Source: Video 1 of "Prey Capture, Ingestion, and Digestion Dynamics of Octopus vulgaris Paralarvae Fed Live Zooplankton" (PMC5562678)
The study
The authors offer live zooplankton (wild-caught, plus crab zoeae hatched in the laboratory) to common octopus paralarvae 3 days after hatching, and film how they handle prey and how the digestive tract behaves.

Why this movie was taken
It is the paper's only cited video, an edited compilation of clips of different paralarvae, some with prey and some alone. Paralarvae were filmed unstained in seawater in a Petri dish, with a colour camera on a binocular microscope. The mantle is transparent, so internal organs can be seen; colours are natural, with no fluorescent marker. Some clips carry a printed label naming the organ of interest (e.g. "Crop"). View, magnification, orientation and brightness change between clips. The paper cites clips up to about second 303 of the video; the real time between frames is not stated, and no clock or scale bar is seen in the two frames checked. Which prey is in each clip is not certain.

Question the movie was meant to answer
How do paralarvae behave towards prey, and what movements and changes in content can be seen in the labelled parts of the digestive tract?

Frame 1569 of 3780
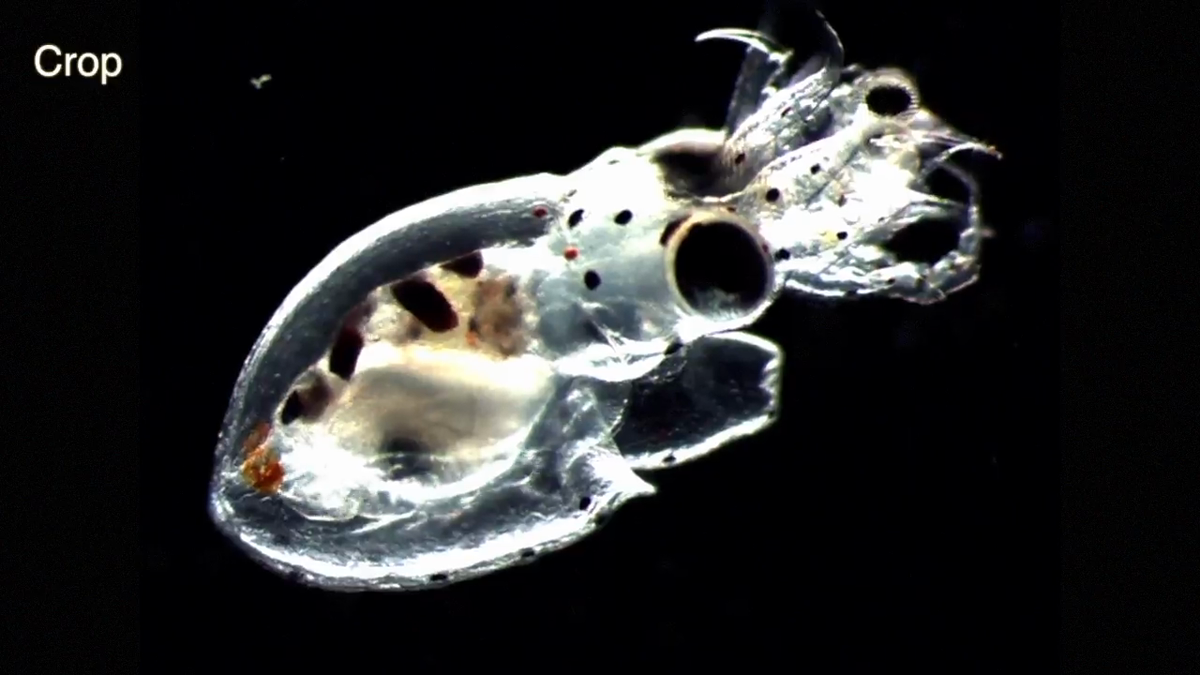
This is a common octopus paralarva, three days post-hatching, a visual hunter whose transparent mantle muscle exposes its gut to view. It jets by expelling mantle water through the funnel, projecting below the head, and seizes prey with short, suckered arms. In octopuses, saliva injected into prey paralyses it and loosens its flesh; the beak and radula then pass soft material down the oesophagus to the crop, a muscular-walled store. From there food moves to the stomach and caecum, while the digestive gland supplies enzymes and absorbs nutrients. The caption, reading "Crop", directs attention to that storage chamber.

The animal lies side-on and is probably feeding: a pale crustacean, with a ring-like eye and a curved, spiny body, is tangled among its arms, though its kind is unclear. Just behind the head, on the dorsal side of the viscera, a mottled brownish mass within yellowish tissue is probably the crop holding food, although dark chromatophores over the viscera partly mask it and could contribute to its colour. The large, pale, smooth organ beneath is probably the digestive gland. The head chromatophores are mostly small, contracted dots, whereas several over the viscera are broader patches. Peristalsis cannot be judged from one frame.

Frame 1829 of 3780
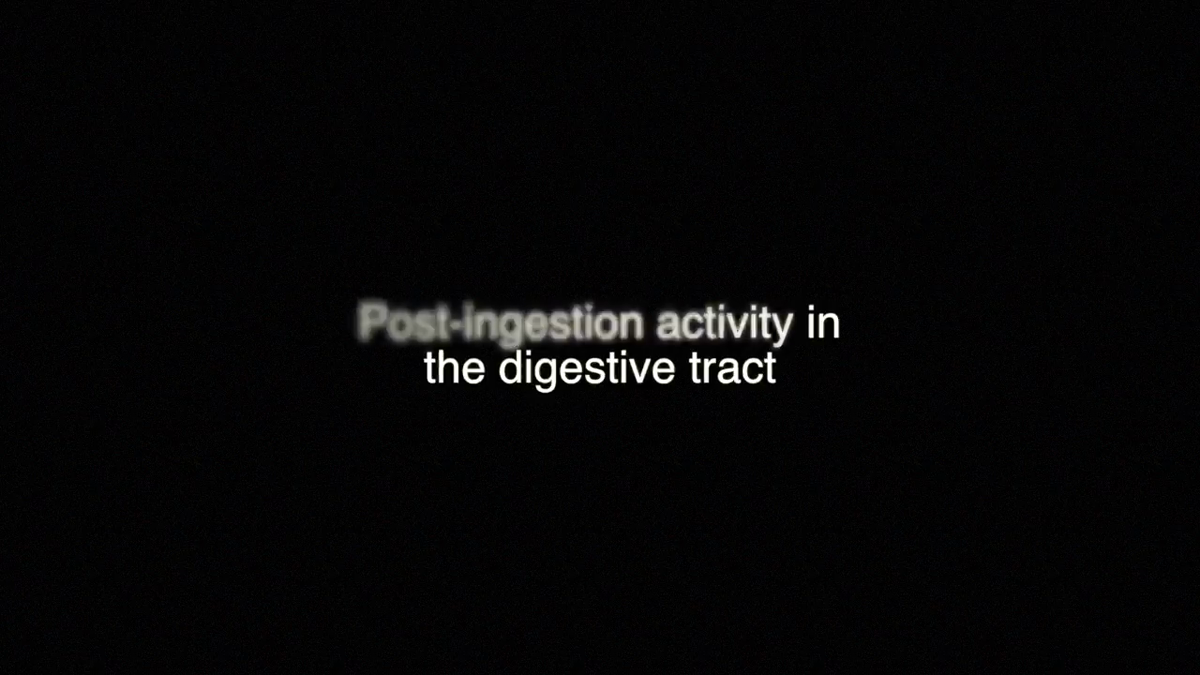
The paralarva reaches the end of a meal: its crop has filled, and a paralarva then lets its prey go. In the close view, the brownish crop keeps nearly the same size and texture under the caption "Crop reached maximum volume", while the ventral mantle edge shifts, probably with ventilation. I see no clear emptying or peristaltic wave. The crustacean stays among the arms throughout this view.

In the next clip a paralarva, probably the same one because a similar orange-red patch marks the rear of its viscera, grips a spiny crustacean, probably a crab zoea. Between about frames 1737 and 1751 the arms come free and spread, and the prey is left drifting apart, matching the caption "Paralarva released the prey". The carcass keeps its general form, consistent with softened flesh being extracted while the exoskeleton is left, though yellowish material remains inside. Crop stretch may signal satiety, but that is a guess. A title card now introduces post-ingestion gut activity.

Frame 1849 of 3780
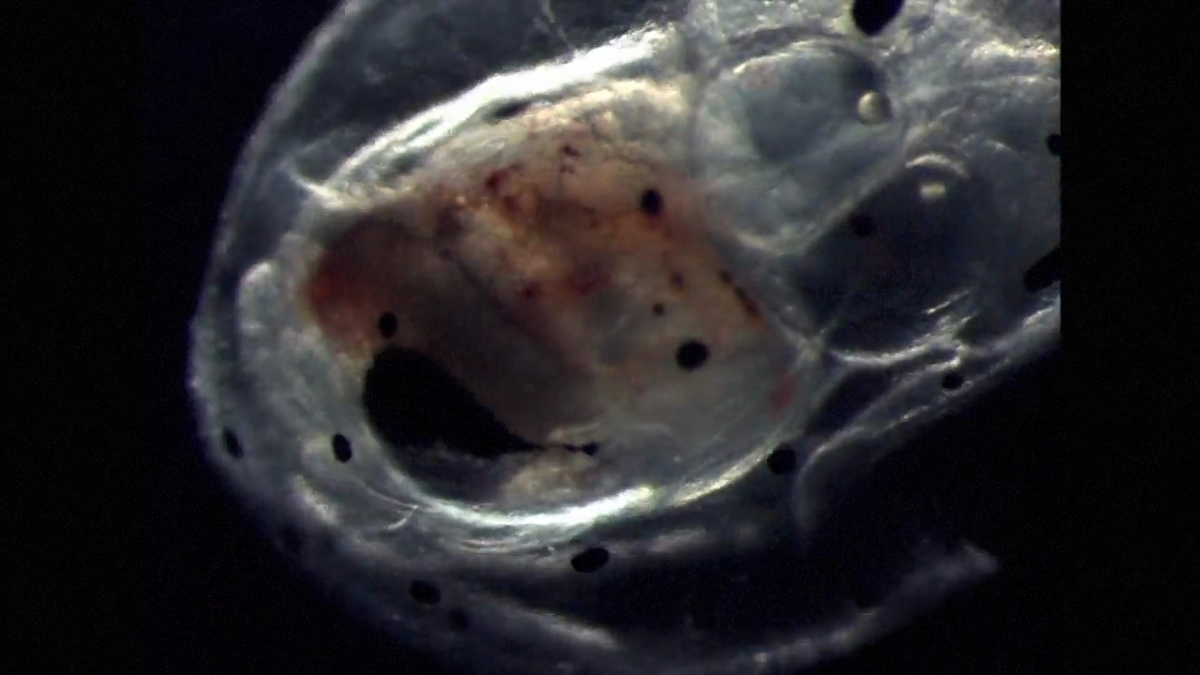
After its meal, this paralarva, seen in a new clip and perhaps a different individual, holds its gut nearly still and keeps breathing. The free ventral mantle edge moves outward from the viscera by more than the organs shift, consistent with the mantle drawing water over the gills, although less than a full cycle is visible. The speckled, orange-brown dorsal mass behind the head, probably the crop with food, keeps its outline; I see no contraction wave or transfer of contents, and the apparent brightening is the clip fading in.

The black, teardrop-shaped organ that narrows forward is almost certainly the ink sac and its duct, dark with stored melanin rather than food. It abuts smooth brownish tissue, probably the digestive gland, while the redder posterior tip could be gland or the stomach–caecum region. In the head, the clear chambers with bright beads are probably statocysts with statoliths, the balance organs. The compact superficial dots are contracted chromatophores.

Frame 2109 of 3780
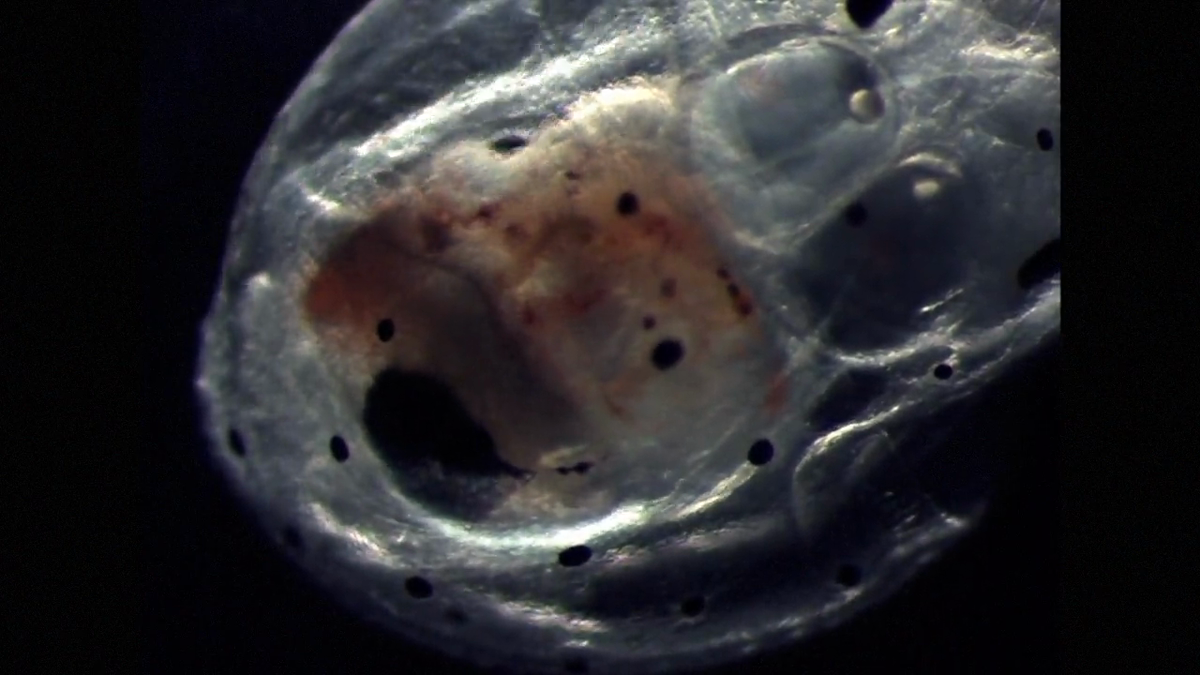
The paralarva's crop is now kneading its meal with regular peristaltic waves, under the caption "Peristaltic crop movement". A narrow dent forms in the dorsal wall near the front of the crop, travels backward along it and fades near the red posterior tissue; the wall then rounds out again before the next one. Three complete waves cross the wall, passing its middle at about frames 1870, 1954 and 2031, and a fourth is under way as the interval ends. They come every 77–84 frames, and each takes roughly 20–30 frames to travel the wall.

As each dent passes, the darker patches inside the crop rearrange and the border with the smooth tissue behind, probably digestive gland, bows or straightens. A dent that moves in one direction and repeats fits a ring of muscle contraction passing along the crop wall, which would mix the meal with enzymes and press portions toward the stomach. Crop peristalsis that shifts the contents is also known from ultrasound of larger octopuses (PMC5474479). The coloured area does not shrink, however, and I cannot follow any portion leaving.

Mantle chromatophores slide over the viscera, one briefly adding a bump to the ink sac's outline, but the sac stays dark with no ink release visible.

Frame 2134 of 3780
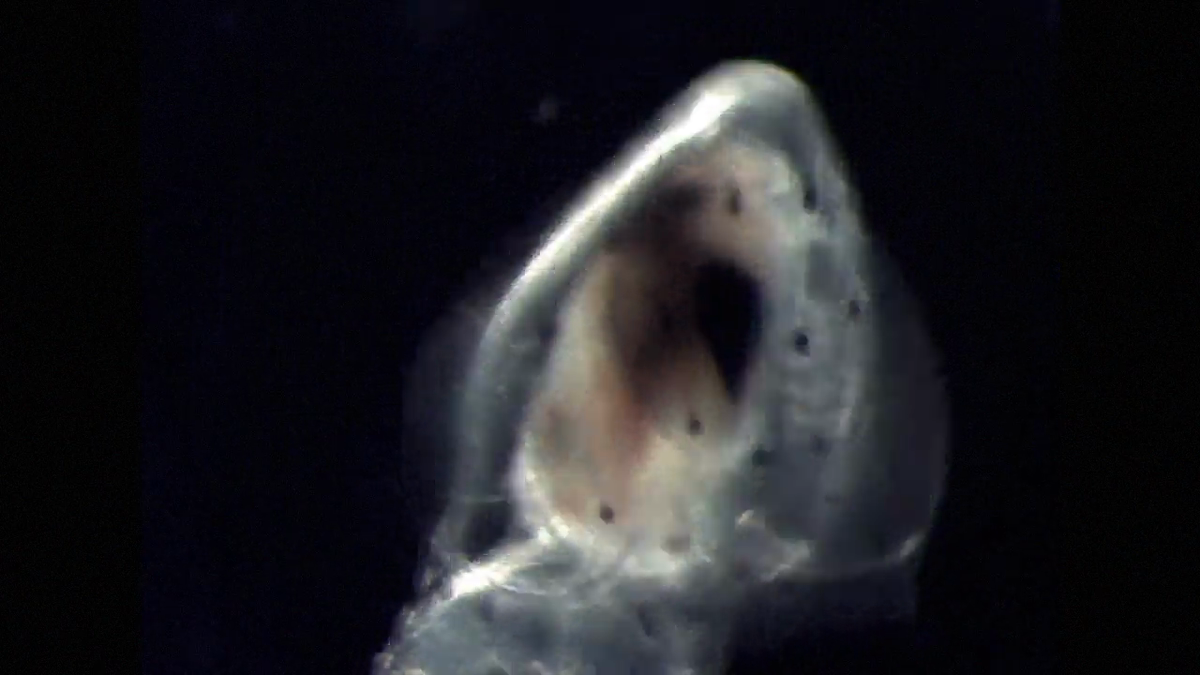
The crop wall keeps squeezing for a few more frames before the scene changes. The dent in its dorsal outline moves backward and deepens just ahead of the red posterior tissue, while the front stays full and the dark patches shift relative to one another. The border with the smooth organ behind straightens, then bows slightly again. This supports local muscular contraction stirring the meal, because mantle pressure alone would probably not displace the dent along the wall. I still see no food passing to the stomach.

The movie then dissolves to another paralarva, or another view, mantle tip uppermost. Its ink sac is full and dark, lying beside brown tissue, probably digestive gland; a diffuse reddish streak runs forward into paler tissue where the crop should lie. The streak may be food or pigmented tissue, so its paleness cannot be read as crop emptying. Faint cross-bars beside the ink sac may be gill folds. The translucent flare around the body may be the expanded mantle, or frames blended during ventilation.

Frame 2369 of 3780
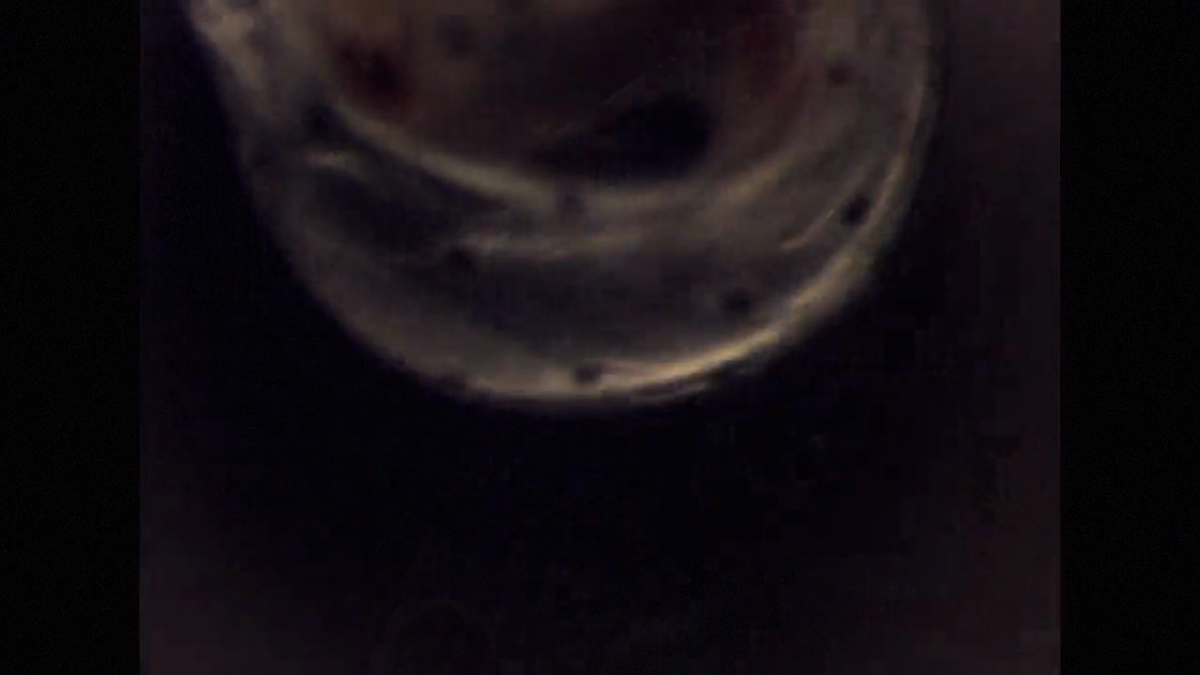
The digestive gland appears to be receiving digested food: the caption "Food come to the DG" points to the brown tissue beside the ink sac, so this tissue is probably the gland. A reddish streak runs forward from it into the paler tissue ahead, and later looks more forked. It may be food material in the gland's ducts or lumen, or crop contents seen through overlying tissue. In octopuses, fine particles in suspension are thought to pass from the caecum into the gland, perhaps moved by cilia (PMC9501996). The streak keeps much the same place beside the ink sac's tip whenever the animal returns to a similar pose, so I cannot confirm that material advances.

Meanwhile the mantle changes between narrow and rounded as it ventilates the folded gills. Early on, several chromatophores open into large reddish-brown discs and are dots again within about 14 frames, as radial muscles pull on their pigment sacs and relax; the streak does not follow this change, so it is probably not a chromatophore. Later the head wrinkles and the whole body swings round with its mantle drawn in, probably a jet stroke, then settles back. The scene then fades into another view, showing the rounded mantle end and dark ink sac; gut movement cannot yet be judged.

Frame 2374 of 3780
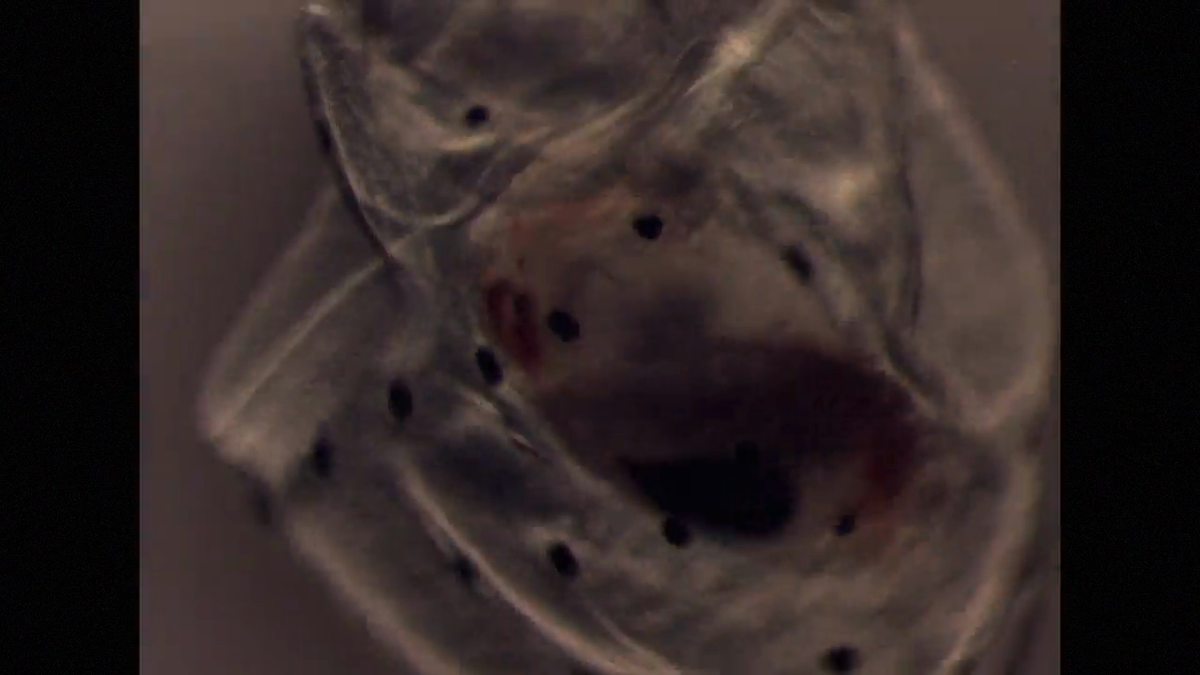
The paralarva now exposes its whole mid-body, but this interval shows no gut contraction or transfer of food. The view brightens as the clip begins, and the viscera sit differently from a few frames before. The ink sac is full and dark in both, so this is probably the same animal displaced, perhaps by a jet, though repositioning or an edit could look the same.

A smooth, dark reddish-brown band lies against the ink sac and is probably the digestive gland, in the same position as the brown tissue in the earlier clips; its redder end, behind the sac, may be gland or the stomach–caecum region. The pale organ ahead of it carries, at its margin near the free mantle edge, a compact red, loop-like body with a defined outline, unlike the earlier diffuse streak. This is probably food in the crop, which looked similarly mottled when labelled earlier, though material inside the intestine, which in octopuses runs forward to an anus near the funnel, is not excluded. The chromatophores are small, dark dots, so their radial muscles are relaxed and pigment hides little of the gut.

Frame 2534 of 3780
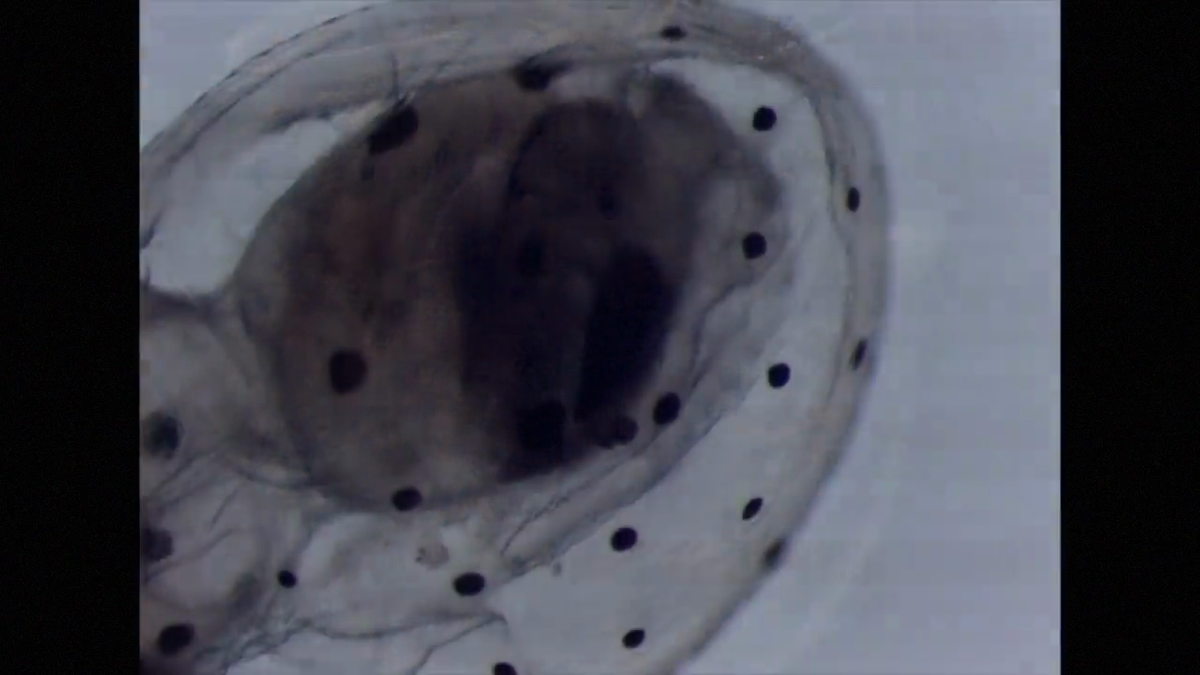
The paralarva probably moves coloured products of its meal between the posterior gut and the digestive gland. The caption "Reddish pigments enter to DG" marks the red tissue behind the ink sac, probably the stomach–caecum region or the gland's own posterior appendages. This patch starts as a short oblique band, broadens toward the midline, then later looks narrower. Its size goes up and down without steady growth, and a reddish margin joins it to the brown tissue around the ink sac both early and late. These shape changes could come from contraction moving soluble or fine material, perhaps carotenoids from crustacean prey, but I cannot trace a red front into the gland; the animal also tilts and lurches through dimmer light partway.

Paired gills with folded lamellae flank the viscera, so this is roughly a ventral view. The brown tissue is the better candidate for digestive gland; the pale organ with red, loop-like contents ahead of it is probably crop.

The last clip shows another view, perhaps another animal, with a full, dark ink sac beside brown viscera, so gut movement cannot yet be judged.

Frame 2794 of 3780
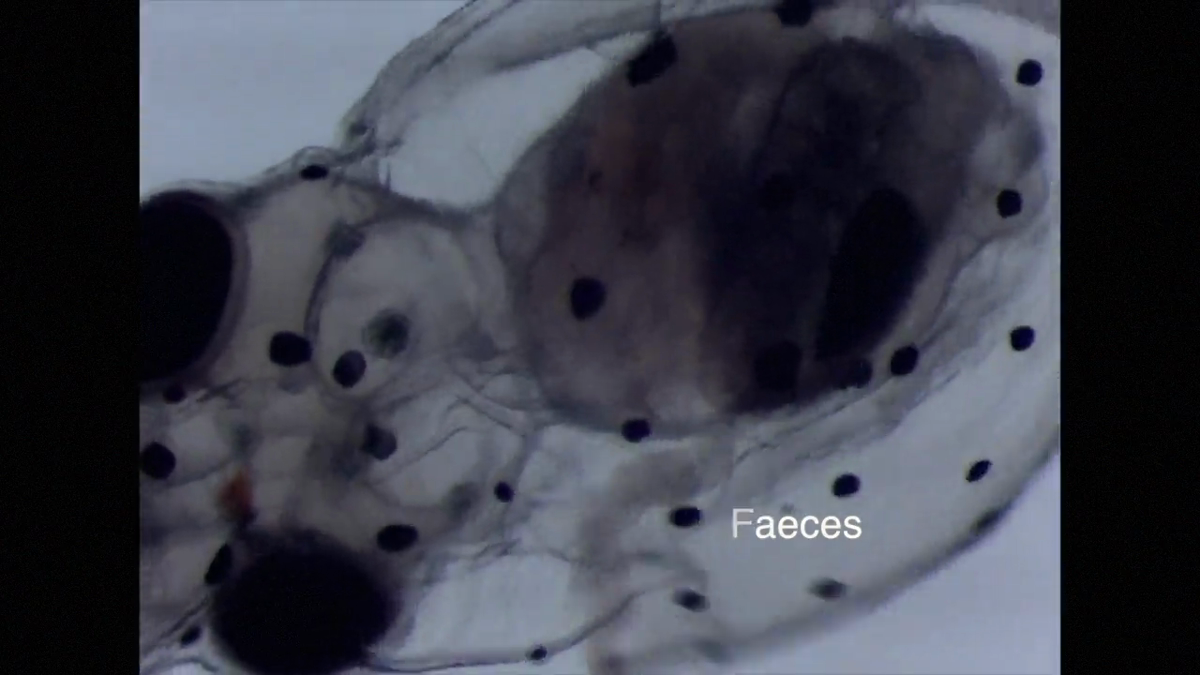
The paralarva is now emptying the end of its gut: under the captions "Defaecation" and "Faeces", pale brown, wispy material collects in the ventral mantle cavity. At first only a small, granular clump lies beneath the viscera. Around frame 2689 a clump sits against the clear, thin-edged tissue below the head, probably the funnel; as the mantle closes on the viscera, by 2696, a small piece hangs outside the body's ventral outline. When the mantle reopens, clumps remain in the gap between the funnel and the free mantle edge. A broader, cloudy strand then appears beside the ventral viscera and reaches toward that gap. This fits the octopus intestine, which runs forward to an anus near the funnel base; hindgut muscle probably pushes out residue bound in mucus.

The mantle repeatedly presses close to the viscera, then opens away from them. Those water movements probably help flush the waste, protecting the gills from fouling, although I see no piece drift away, and the overlying mantle margin may add to the brown tint.

The ink sac stays full and dark, so the material is not ink. A greyish lobe behind it looks more separate at one point, but with the animal shifting I cannot call this a gut contraction.

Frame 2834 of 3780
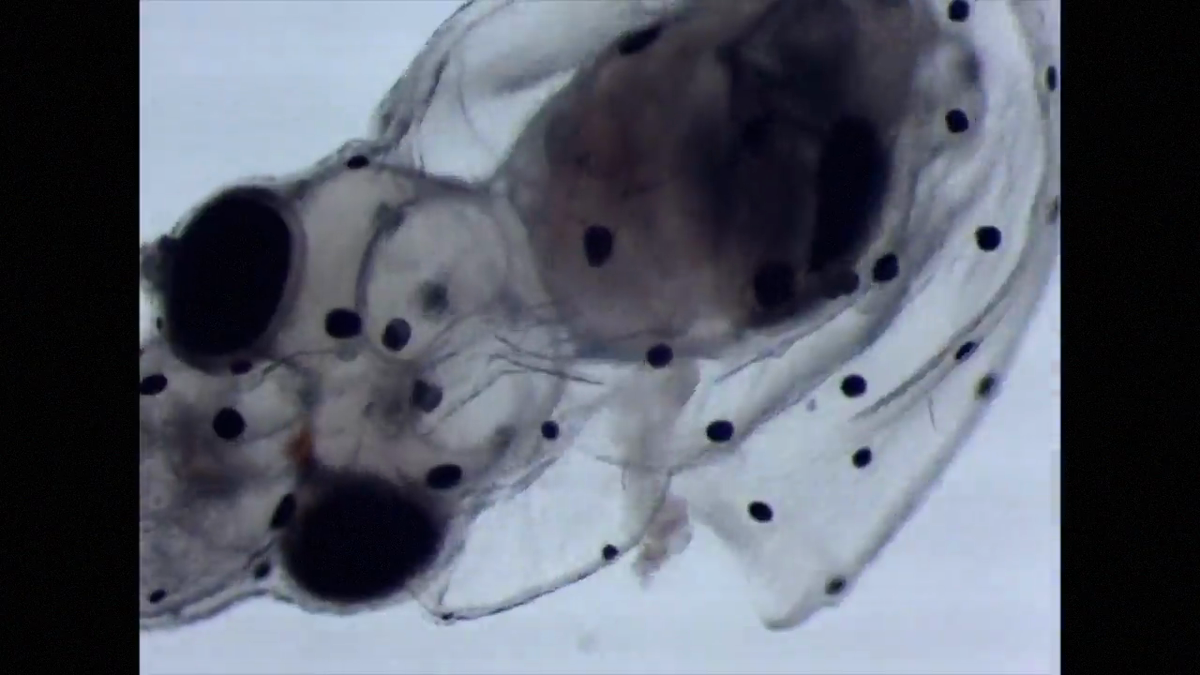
The paralarva's faeces now protrude well clear of its body, though still joined to a strand in the mantle cavity. The pale brown strand runs from beside the ventral viscera and ends in a denser, ragged clump in open water, in the gap between the free mantle margin and the thin-edged, clear tissue below the head, probably the funnel. This position suggests waste is hanging out through the mantle opening, whereas faecal ropes of O. vulgaris are described as ejected through the funnel by a mantle contraction (PMC5474479); overlapping transparent layers could mislead here.

The strand starts broad and cloudy, then looks narrower with a knotted tip, but hardly lengthens once its end is visible. Much of its apparent advance comes from the animal shifting, which exposes the mantle edge. Holding together while the mantle flexes fits residue bound in mucus, probably keeping particles off the gills. I see neither a detached pellet nor a clear hindgut contraction. The narrower ink sac probably reflects body tilt.

